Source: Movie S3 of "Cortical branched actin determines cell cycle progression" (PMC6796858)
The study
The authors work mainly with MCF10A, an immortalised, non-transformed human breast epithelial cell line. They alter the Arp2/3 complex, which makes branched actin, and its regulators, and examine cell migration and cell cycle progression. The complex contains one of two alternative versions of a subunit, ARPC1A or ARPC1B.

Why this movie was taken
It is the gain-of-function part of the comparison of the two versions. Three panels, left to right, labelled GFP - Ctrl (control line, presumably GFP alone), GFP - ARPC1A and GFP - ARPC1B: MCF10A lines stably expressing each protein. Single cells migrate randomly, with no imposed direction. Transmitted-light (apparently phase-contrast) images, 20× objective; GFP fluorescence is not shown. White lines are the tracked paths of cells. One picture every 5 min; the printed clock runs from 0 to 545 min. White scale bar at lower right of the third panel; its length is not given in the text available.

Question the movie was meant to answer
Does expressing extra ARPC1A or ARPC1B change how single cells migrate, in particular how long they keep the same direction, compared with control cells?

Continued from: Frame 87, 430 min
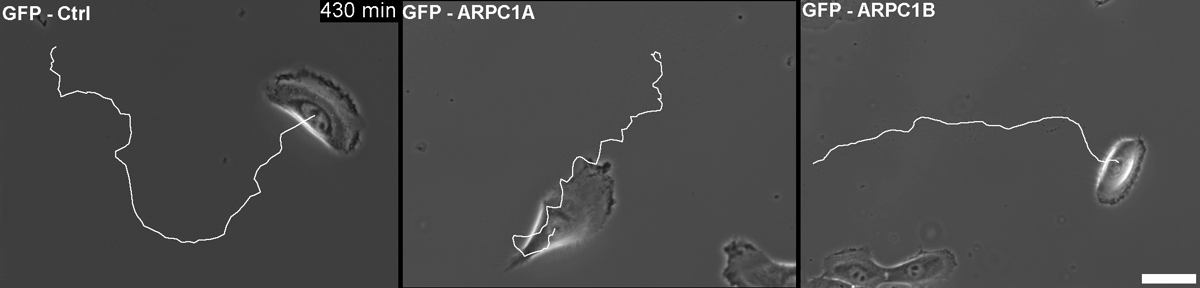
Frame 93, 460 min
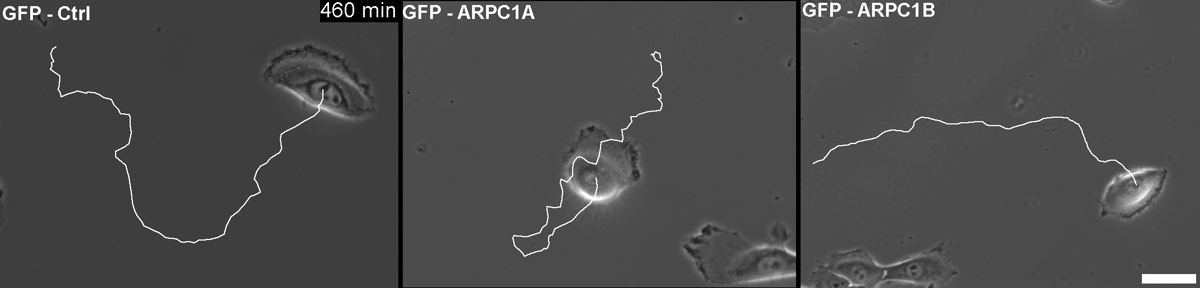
The ARPC1A cell finally frees its rear, supporting the idea that slow release, not lack of protrusion, was holding it back. Between 430 and 435 min the tail lets go and the body snaps forward into a thick, haloed half-moon, leaving fine retraction fibres, as expected if stored contractile tension outlasted the adhesions. Ruffles persist on the right, then spread around the upper margin, and by 460 min the smooth rear faces down, bending the path upward. It travels roughly twice as far as either other tracked cell here. An untracked ARPC1A neighbour also advances leftward behind a broad ruffling front, so persistent protrusion is possible in this line.

The control cell keeps its lamellipodium as it rotates to face upward, moving modestly.

The ARPC1B cell's rightward heading lasts only about 20 min. Its ruffles shift to the lower right, opposite a smooth, haloed edge, and its path again runs down and to the right, as it did after the turn at about 350 min.

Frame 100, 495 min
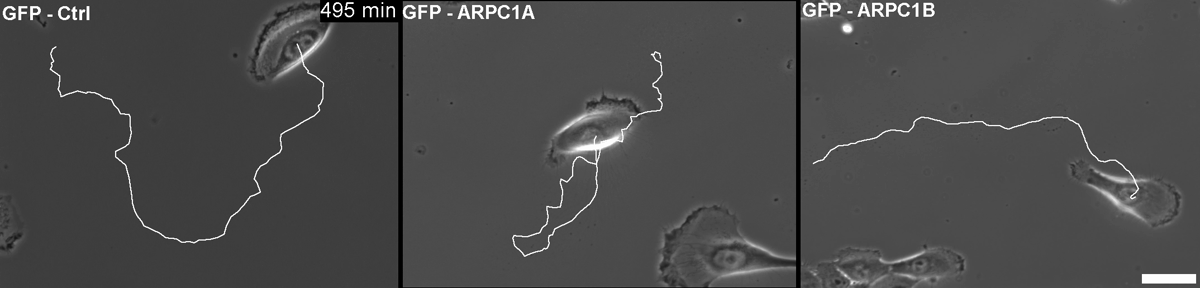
The ARPC1B cell now enters the kind of contest seen repeatedly in the ARPC1A cell. Its ruffles first spread along the lower side, opposite a smooth, haloed edge. By 485 min a second ruffling protrusion reaches back toward the upper left, and by 495 min the cell is drawn out between this narrow lobe and a broader right-hand front. The nucleus nearly stalls and the path folds into a small hook, probably because the two ends pull against each other. Competing fronts are therefore not peculiar to the ARPC1A cell.

The ARPC1A cell keeps its front facing upward while contracting into a thick, strongly haloed body at 480 min, then respreads sideways. By 495 min its upper-left flank is smooth and ruffling is split between the upper right and the opposite tip, so polarity is again contested. Its untracked neighbour keeps its leftward front, stretching a long tail.

The control cell's lamellipodium stays single but rotates further, turning its path toward the upper left.

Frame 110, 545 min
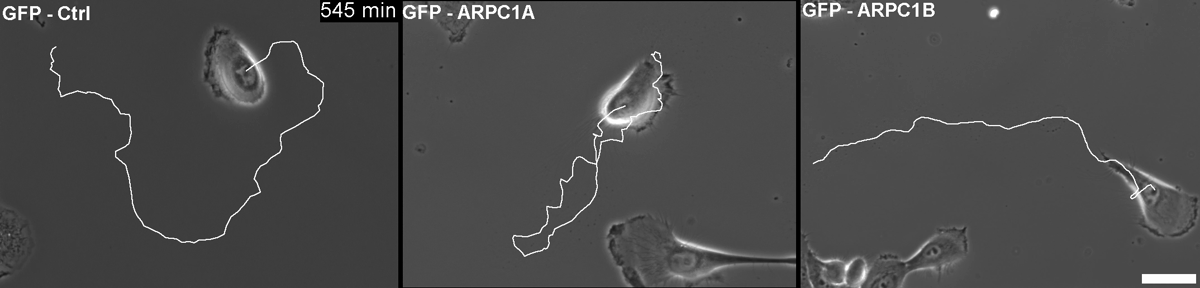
The ARPC1A cell resolves its contested polarity by stretching and then letting go. It lengthens between two ruffling ends by 505 min. The lower-left end then loses its ruffles and narrows to an anchored tail, and the body barely moves until 535 min. Between 535 and 540 min the tail releases and the body recoils up and to the right, leaving fine retraction fibres, again as if stored tension outlasted the adhesions.

The ARPC1B cell only partly settles its contest. Its upper-left lobe withdraws between 510 and 520 min and the right-hand front spreads, but by 530 min a narrow extension again reaches back to the upper left and stays there to the end, so the nucleus gains little ground. The control cell's lamellipodium rotates to face left, hooking its path back.

An untracked cell in the ARPC1B field rounds into a smooth, bright ring by 520 min, elongates by 535 min and becomes two adjacent bodies by 540 min, probably mitosis. Unlike the migratory retractions, it shows no ruffling crescent.

Overall, net displacement is about 0.82 of path length for the ARPC1B cell, 0.30 for the looping control and 0.11 for the ARPC1A cell, which ends near its start. That ranking could suggest ARPC1B promotes persistence, but one cell per line cannot establish it.

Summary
MCF10A cells crawl when a lamellipodium, presumably pushed by Arp2/3-branched actin, dominates one side while contraction and adhesion release bring up the opposite side. Direction depends on how long that polarity lasts.

The control cell repeatedly forms one broad front. It turns abruptly at 80-95 min, rounds and respreads at 155-190 min, runs nearly straight until about 220 min, then curves as its front slides around the margin, ending in a wide loop.

The ARPC1A cell repeatedly loses, moves or splits its front, yet until about 340 min its jagged steps add up to a diagonal advance. It then reverses, stalls on an anchored tail at 380-430 min, recoils at 430-435 min and returns near its start.

The ARPC1B cell keeps its front and heading, with a brief kink at about 160 min, until about 350 min. It then bends downward, turns back rightward only at 410-430 min, enters a two-front contest from about 485 min and is still drawn out at the end.

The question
The movie answers it only partly. The tracked ARPC1B cell is the most directional: net displacement is 0.94 of path length by 310 min and 0.82 by 545 min, against 0.30 for control and 0.11 for ARPC1A at 545 min. Its path is nevertheless the shortest, about two-thirds of the control's, so its advantage is in keeping direction, not in speed. The ARPC1A cell's low final value comes largely from one reversal: by 335-345 min its ratio (0.73) was slightly above the control's (0.62-0.63), although its path was more jagged from one quarter-hour to the next. This cell is therefore not clearly less, or more, persistent than the control. In the companion depletion movie (Movie S2), the ARPC1A-depleted cell shown runs far along a smooth path while the ARPC1B-depleted one jitters and loops, which fits ARPC1B supporting persistence; its control cell also turns repeatedly. But these too are single examples. One tracked cell per line, probably chosen, cannot separate an effect from normal variation, and neither expression level nor incorporation into Arp2/3 is visible. Directional autocorrelation over many cells is needed.

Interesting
1. Cells in all three lines contract into thick or rounded bodies yet keep a ruffling crescent, from which they respread (control 170-190 min, ARPC1A 325-345 min, ARPC1B 215-245 min). The crescent may carry polarity through contraction, although in the ARPC1A cell it often moves. I am fairly confident of the pattern, less of the cause. Test: image Rac activity and Arp2/3 during rounding, and switch Rac off locally in the crescent.

2. The ARPC1A cell stalls while its front still ruffles, then jumps when its tail lets go (430-435 and 535-540 min). Rear adhesion release may limit its speed. Moderately confident, in one cell. Test: image paxillin with traction forces, and alter ROCK or adhesion turnover.

3. The ARPC1A cell's return runs within about half a cell length of its outward path (405-545 min). It may be guided by matrix or retraction fibres left behind: MDCK and Caco2 epithelial cells leave footprints that steer later movement, and MDCK footprints contain fibronectin and laminin [PMC8257581]. Low confidence, since chance could produce this. Test: stain deposited laminin and fibronectin, compare many tracks with simulated random walks, and offer cells tracks already laid down by others.

